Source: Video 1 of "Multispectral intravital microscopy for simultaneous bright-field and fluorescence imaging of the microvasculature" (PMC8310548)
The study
The authors attach a four-camera unit to a standard inverted microscope to record bright-field and two fluorescence channels at the same time in living tissue. They test it on beads on glass and in the exposed extensor digitorum longus (EDL) muscle of anaesthetised rats.

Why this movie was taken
It is an in vivo demonstration in the EDL microcirculation. Two types of 1 µm fluorescent beads were infused through a tail vein: one emits at 645 nm (red, >600 nm channel), the other at 560 nm (green, 565/24 nm channel). The long-pass red channel can also pick up some 560 nm emission, so a bead may show in both. Left panel: bright-field (grey) with red and green overlaid. Right panel: red and green only. The bright-field camera has a 450 nm filter, which makes red blood cells stand out because haemoglobin absorbs there. Colours were added to monochrome images. Acquisition was 16.7 frames per second (60 ms apart, 40 ms exposure); playback speed is not stated. No clock or scale bar.

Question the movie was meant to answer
Where are the beads relative to the vessel and its contents, and which of them, if any, move, how and how fast?

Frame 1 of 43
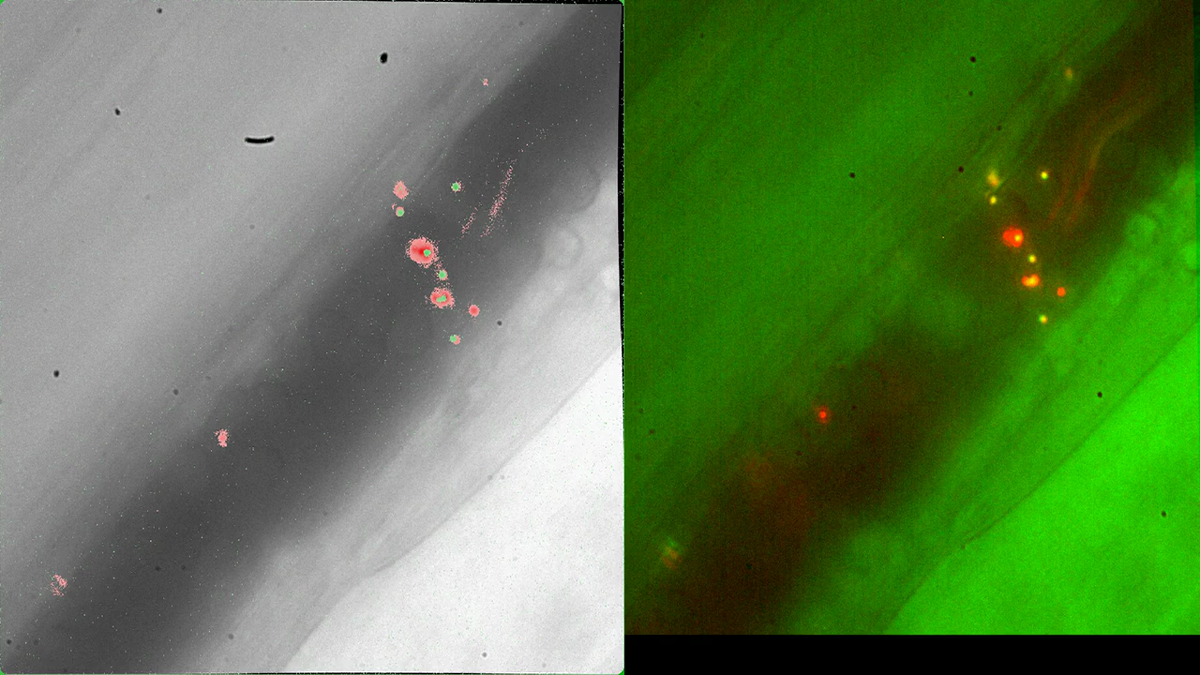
A microvessel runs through the rat's EDL muscle, carrying red cells in plasma inside an endothelial tube, flanked by muscle and connective tissue. Haemoglobin absorbs strongly at 450 nm, so the blood column stands out as a broad dark band, too dense to resolve single red cells. Faint pale, round bodies, each about a quarter as wide as the lumen, lie within the band and along its edges. They contain little haemoglobin, so they are probably leukocytes near the wall. Leukocytes gather this way mainly in venules, so a venule is likelier than an arteriole or capillary.

The 1 µm beads, much smaller than a red cell, should travel with the blood unless they are held at the wall, taken up by or stuck to leukocytes, or lodged in a side branch. The experiment asks which of these fates each bead has met.

Two populations already seem to be present. A group of compact, round beads lies across the vessel and at its margin, with a few more farther along. They barely moved during the 40 ms exposure, so they are probably adherent or trapped, and the larger bright spots may be aggregates or out-of-focus beads. Several show in both channels, as expected for 560 nm beads bleeding into the long-pass channel. Beside this group, faint curved streaks in the >600 nm channel follow the lumen, probably beads carried by flow during the exposure. Their direction and speed need later frames.

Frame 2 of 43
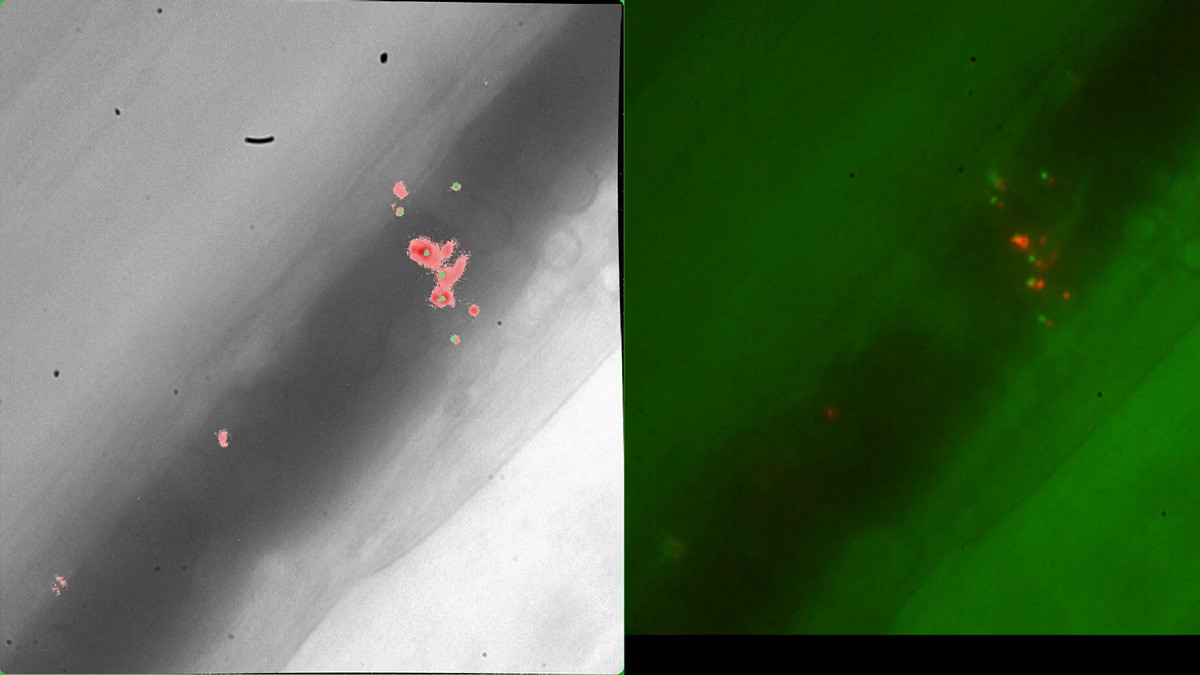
Blood is still carrying some beads past a group that stays put. The compact beads across the vessel and at its margin, and the two farther along, keep their positions in the bright-field overlay, which supports adhesion or trapping, though two frames cannot rule out very slow movement. The apparent splitting of beads in the fluorescence panel is a uniform offset between channels, and its overall dimming is probably a display change, so neither is bead movement or loss.

The curved streaks in the >600 nm channel have gone from their earlier place in the lumen, and two shorter, elongated signals now lie among the held beads. If these are the same beads, they moved along the vessel toward the group, and the shorter streaks suggest slowing, perhaps near the wall or the held beads. They could equally be new arrivals, so direction and speed remain open. Single red cells cannot be followed, but the pale, probably leukocyte, bodies shift by no more than about a quarter of their width in this step. Whatever made the earlier streaks was moving far faster than these wall-side cells.

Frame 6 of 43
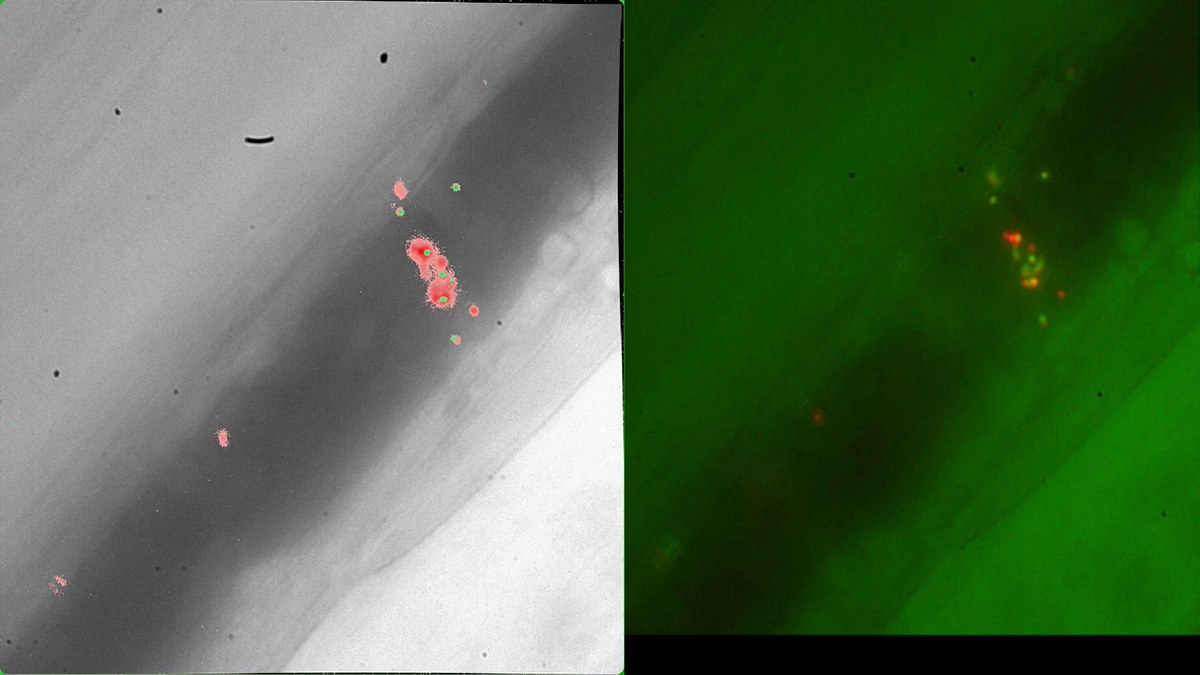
The arriving beads have dropped from streaking speed to a slow creep, and they keep creeping through the held group. The larger elongated signal shortens to compact spots over the first frames, then moves on down the vessel. The smaller one rounds up early but also drifts down the vessel. Their slowest moment comes in the middle of the interval; by its end they are moving again, by several per cent to about a sixth of a leukocyte width per frame. This supports braking of beads that came down the stream rather than a stop.

Three small 560 nm signals become clear in the moving set, perhaps because slower beads concentrate their light on fewer pixels. At least part of its >600 nm light may therefore be bleed-through from 560 nm beads.

The pale round cells along the walls creep down the vessel at a similar pace, a few per cent to about a seventh of their width per frame. Slow movement close to the endothelium, among cells moving far slower than the opening streak, is what rolling leukocytes show (PMC4010495). The beads may have been captured at the wall with such a cell, or simply slowed by wall drag; these frames do not decide. The other beads hold their positions in the overlay.

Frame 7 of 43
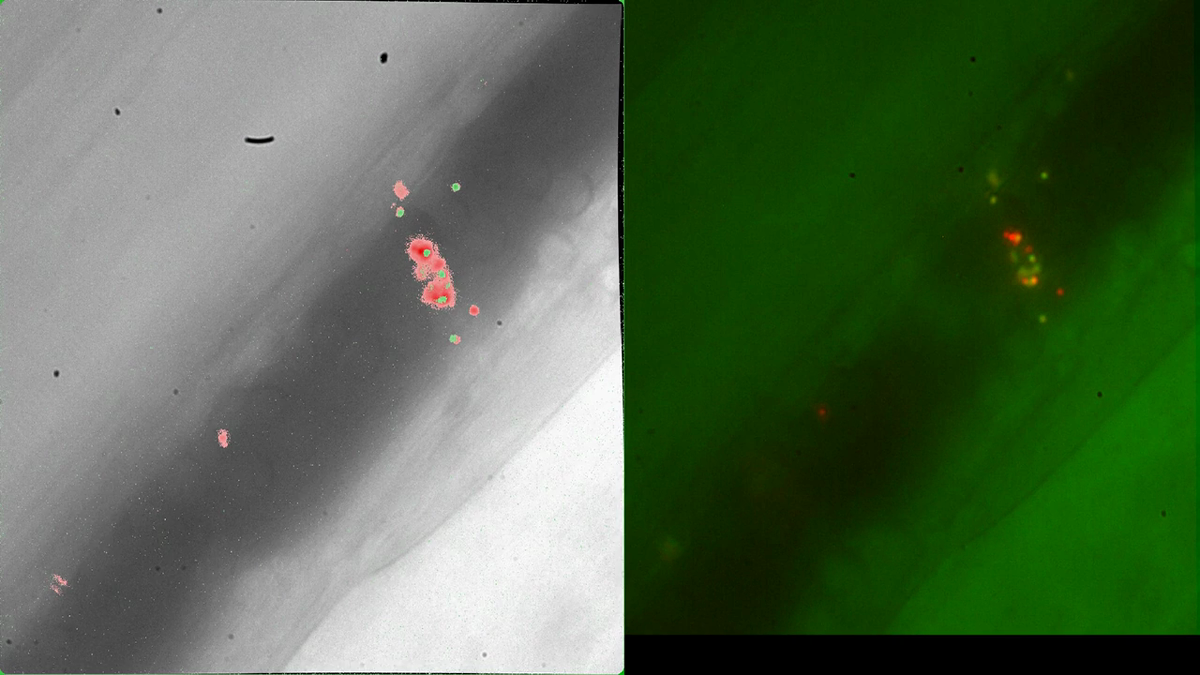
The arriving beads keep creeping through the held group as a set. In this step its three 560 nm signals all shift a short way down the vessel, by about a tenth of a leukocyte width, and the small >600 nm spot above them moves too. The merging of >600 nm spots is therefore movement past the held beads rather than flicker. No fresh streak appears in the lumen, and the beads at the margin and farther along keep their positions in the bright-field overlay.

The two fluorescence channels now line up better. The bead at the group's lower margin overlaps in both, so it is probably a single 560 nm bead bleeding through, while its neighbour shows only above 600 nm, as expected for a 645 nm bead.

The shared direction suggests that the moving beads are carried together. The pale cells along the walls also advance by a small fraction of their width, so the set is keeping pace with them. One step cannot separate a common carrier from slow plasma near the wall.

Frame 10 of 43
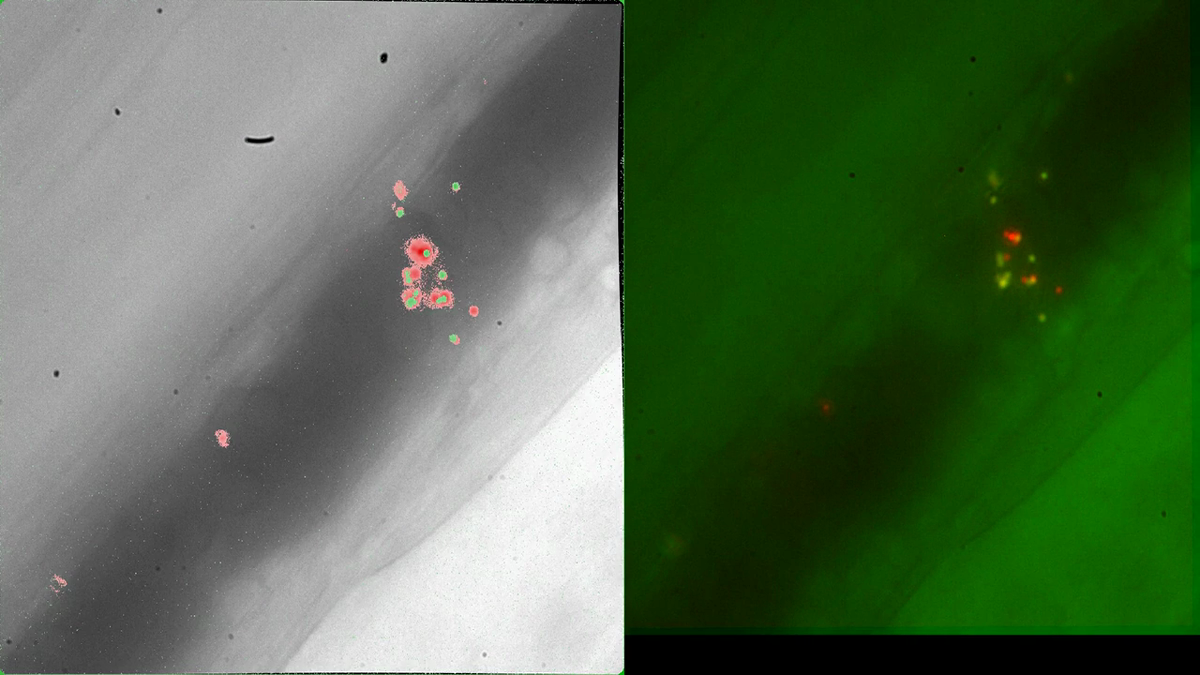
The creeping beads now slide out from among the held ones together. The merged signal inside the group separates into two clear sets. The upper large bead, those on the far side and the beads farther along the vessel stay fixed, while at least three signals shift obliquely across the lumen, keeping roughly the same spacing. Their steps shrink, from about a quarter of a leukocyte width to almost nothing over the last frame.

This shared slowing argues against each bead catching separately. It favours beads riding on one aggregate or cell, or a fall in local flow. The pale cells nearby keep creeping, with no common slowing, which leans toward a carrier gripping the wall. The fixed beads are probably held at the wall or outside the stream. The moving beads' 560 nm signal grows clearer as they slow, which supports less smearing during the exposure, though a focus change could add to it.

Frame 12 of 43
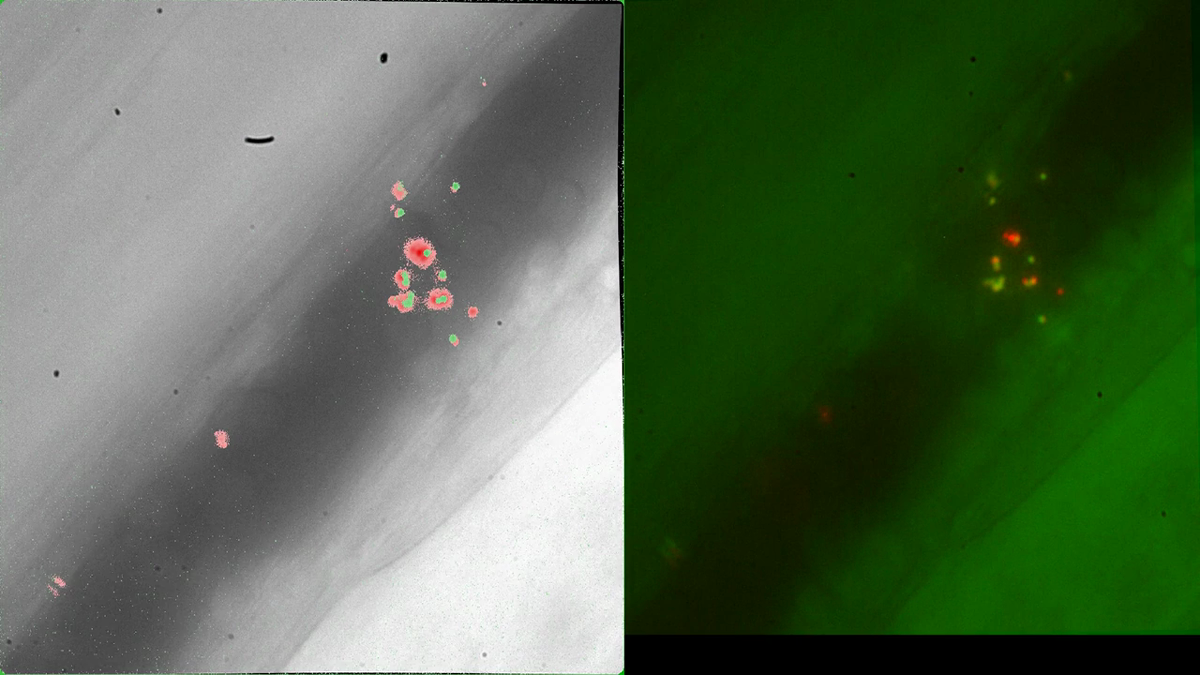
The lower beads inside the group are still creeping, while the beads around them stay held. Two neighbouring signals edge together, mainly along the vessel and slightly toward one side wall, in small steps, and their >600 nm parts travel farther than their 560 nm parts. In the upper one, the >600 nm part crosses from one side of the 560 nm part to the other. The near-halt I described last time was therefore only a slow phase.

Creep this slow, next to beads that do not move, matches the pace of the pale round cells along the walls. It therefore fits a leukocyte or aggregate carrying several beads along the endothelium, or slow plasma beside it. The changed spacing between channels could mean that the carrier is turning, or that a 645 nm bead is passing a slower 560 nm bead at another depth. Channel offset could contribute.

The large upper bead and those downstream are still fixed. The speck near the wall upstream was already faintly fluorescent, so it is not a new arrival.

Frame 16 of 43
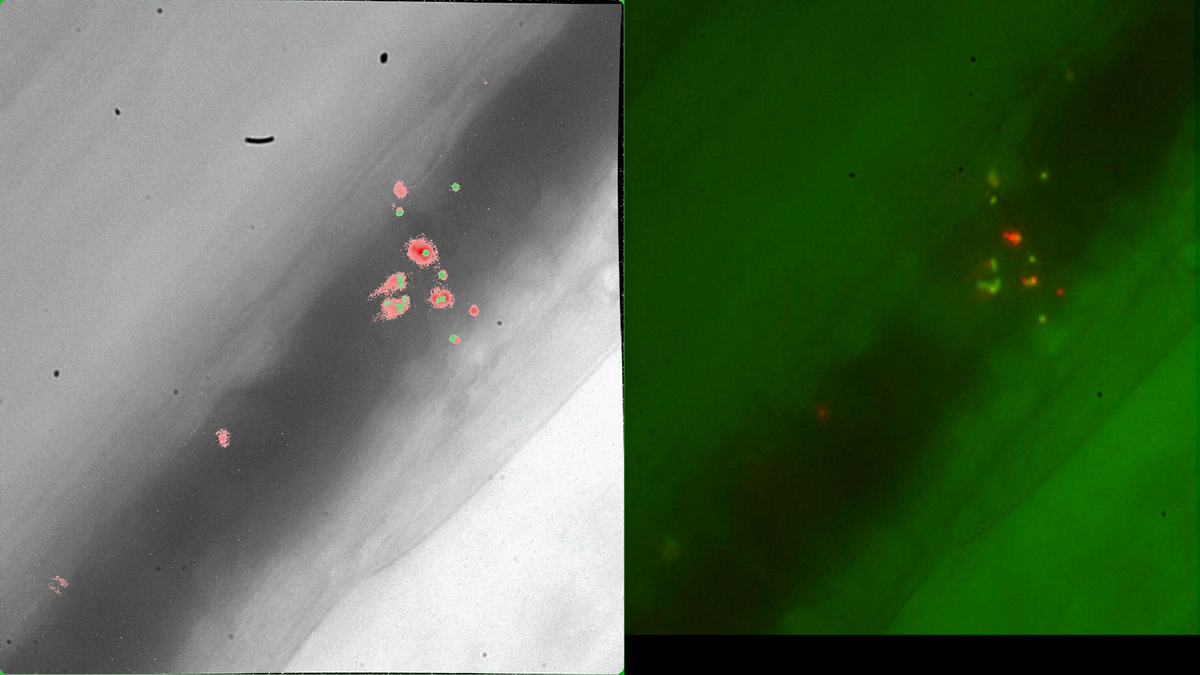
The bead group has just broken loose again. Its two lower beads, or small bead clusters, stood almost still for about three frames (roughly 180 ms at 60 ms per frame). Both now stretch at once into >600 nm tails pointing down the vessel, within one exposure. The large upper bead, the far-side beads and those downstream stay fixed, so this is not tissue movement or whole-field blur. Simultaneous release by two separate beads is less likely than release of one carrier or a shared push from the plasma.

The beads therefore move in a stop-and-go way: fast at the start of the movie, then slowing, pausing and restarting after about 0.9 s. While they paused, a pale cell along the far wall slid more than its own width down the vessel in the fluorescence panel. A halt of the whole stream therefore does not explain the pause. Rolling leukocytes elsewhere move jerkily and jump forward when an adhesive tether breaks (PMC8230032), so a grip that fails is a good candidate here, though no bond is visible.

Most of the 560 nm signal stays in place. A camera-timing offset or a faint 560 nm smear below the display threshold could explain this without the beads parting.

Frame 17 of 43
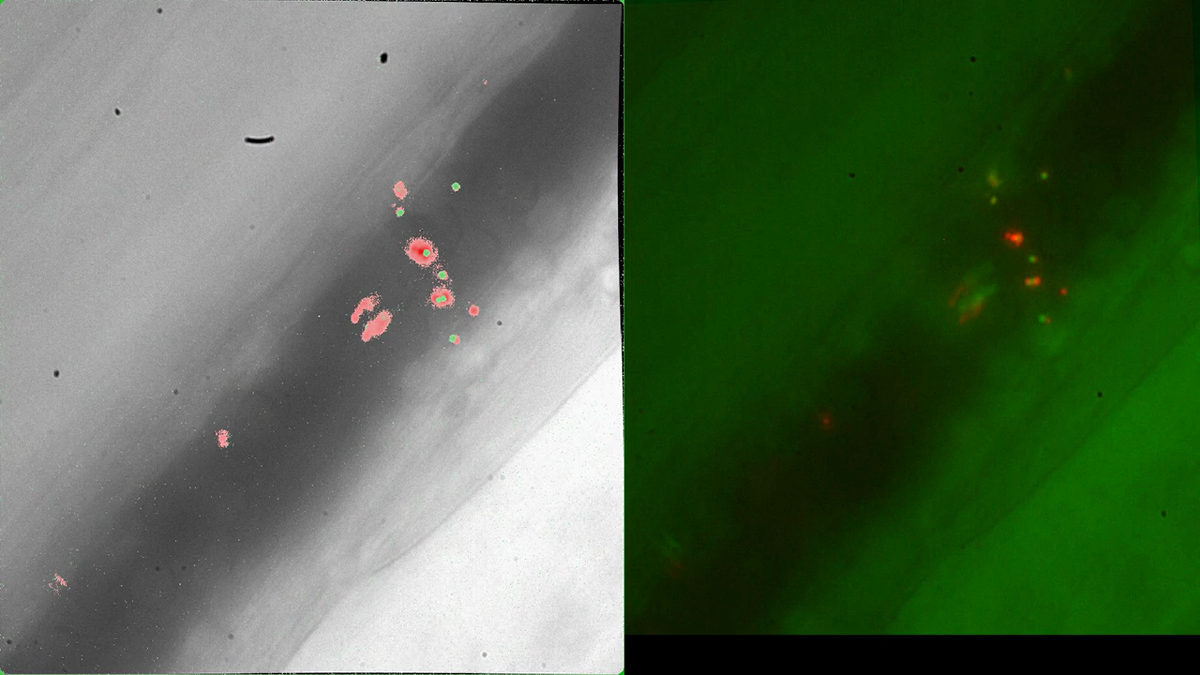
The release now carries both lower beads, or small clusters, clear of the held group and down the vessel. Each has become an elongated streak parallel to the vessel axis and has moved by most of its own length in one frame, so this is real transport, much faster than the earlier creep. The upper one travels slightly farther, as expected if the two ride separate streamlines, though a turning carrier could do the same.

The 560 nm signal has left with them: its old sites are empty in the overlay, and faint 560 nm streaks lie beside the >600 nm ones, slightly upstream. Beads of the two kinds are therefore not parting. A camera-timing offset, with the smeared 560 nm light mostly falling below the overlay's threshold, fits better.

The large upper bead, the far-side beads and those downstream stay put, consistent with firm adhesion or a position outside the stream. The pale cells along the walls show no jump of this size in this step. A pulse through the whole lumen is therefore less likely than release of this group, or a push confined to its part of the stream.

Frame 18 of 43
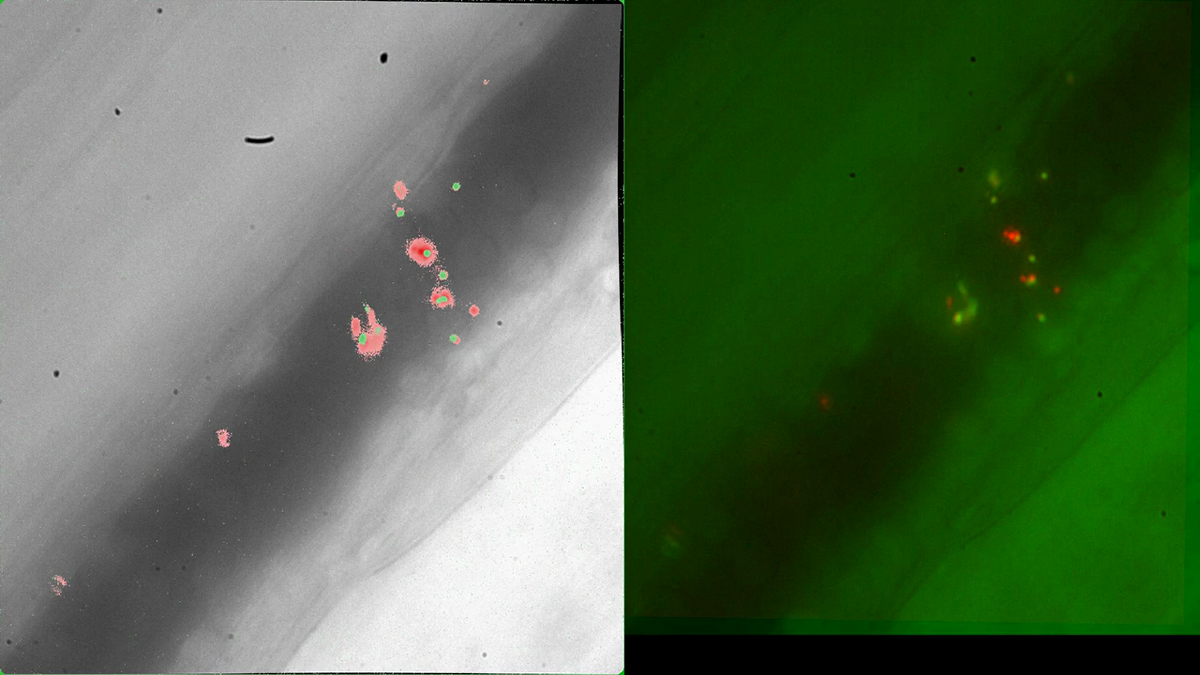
The surge slackens around the two lower beads or small clusters. They are still moving down the vessel, but by less than half the previous step, and their parallel streaks become a hooked shape whose limbs turn obliquely toward the wall beside the held group. Compact 560 nm spots reappear within it, as expected when slower beads smear their light less. The pair is therefore not simply carried on two separate straight streamlines.

Three 560 nm spots now lie in the hook, so it probably contains at least three beads. The bend could come from beads overlapping at different depths, or from a carrier turning as it slows or catches on the wall. Slowing within two frames of release fits either a brief push or a grip that lets go and partly catches again, and one step cannot separate them. The surrounding beads hold their positions in the overlay; the fluorescence panel's overall shift is realignment.

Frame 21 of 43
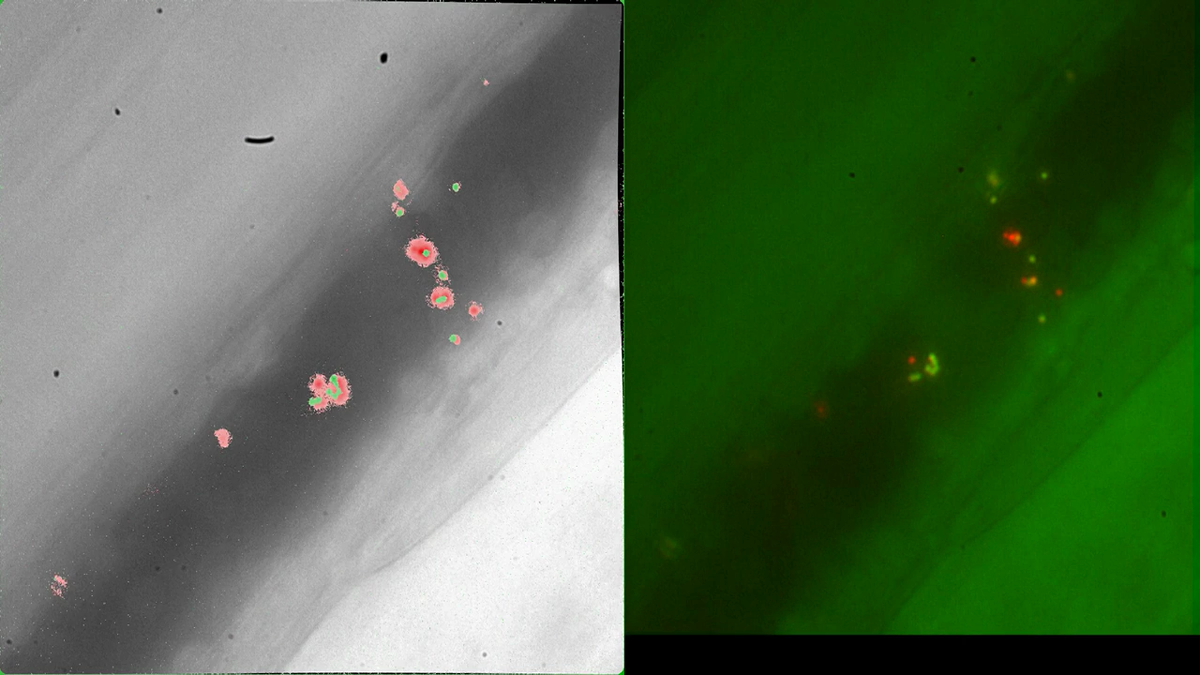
The lower beads surge once more along the vessel and then almost stop together as one compact group, well clear of the held beads. They cover more than one and a half group widths. Almost all the travel falls around one streaked frame; by the next they have rounded up, and over the last 60 ms they barely move.

At rest, a >600 nm-only bead, probably a 645 nm type, sits beside several 560 nm signals. The whole group is about as wide as one of the pale round cells. Their staying clustered through repeated surges, at that size, strengthens the case for one carrier: an aggregate, or more likely a leukocyte bearing beads.

In the fluorescence panel, one pale cell along the near wall, level with the group, also jumps about two of its own widths in these same frames, while most other pale cells keep their slow creep. A push confined to that stretch of the stream, or two separate releases from the wall, could do this; a surge of the whole blood column would have moved the rest. The 560 nm signal trailed upstream during the surge and realigned at rest, supporting a camera-timing offset. The other beads stay held.

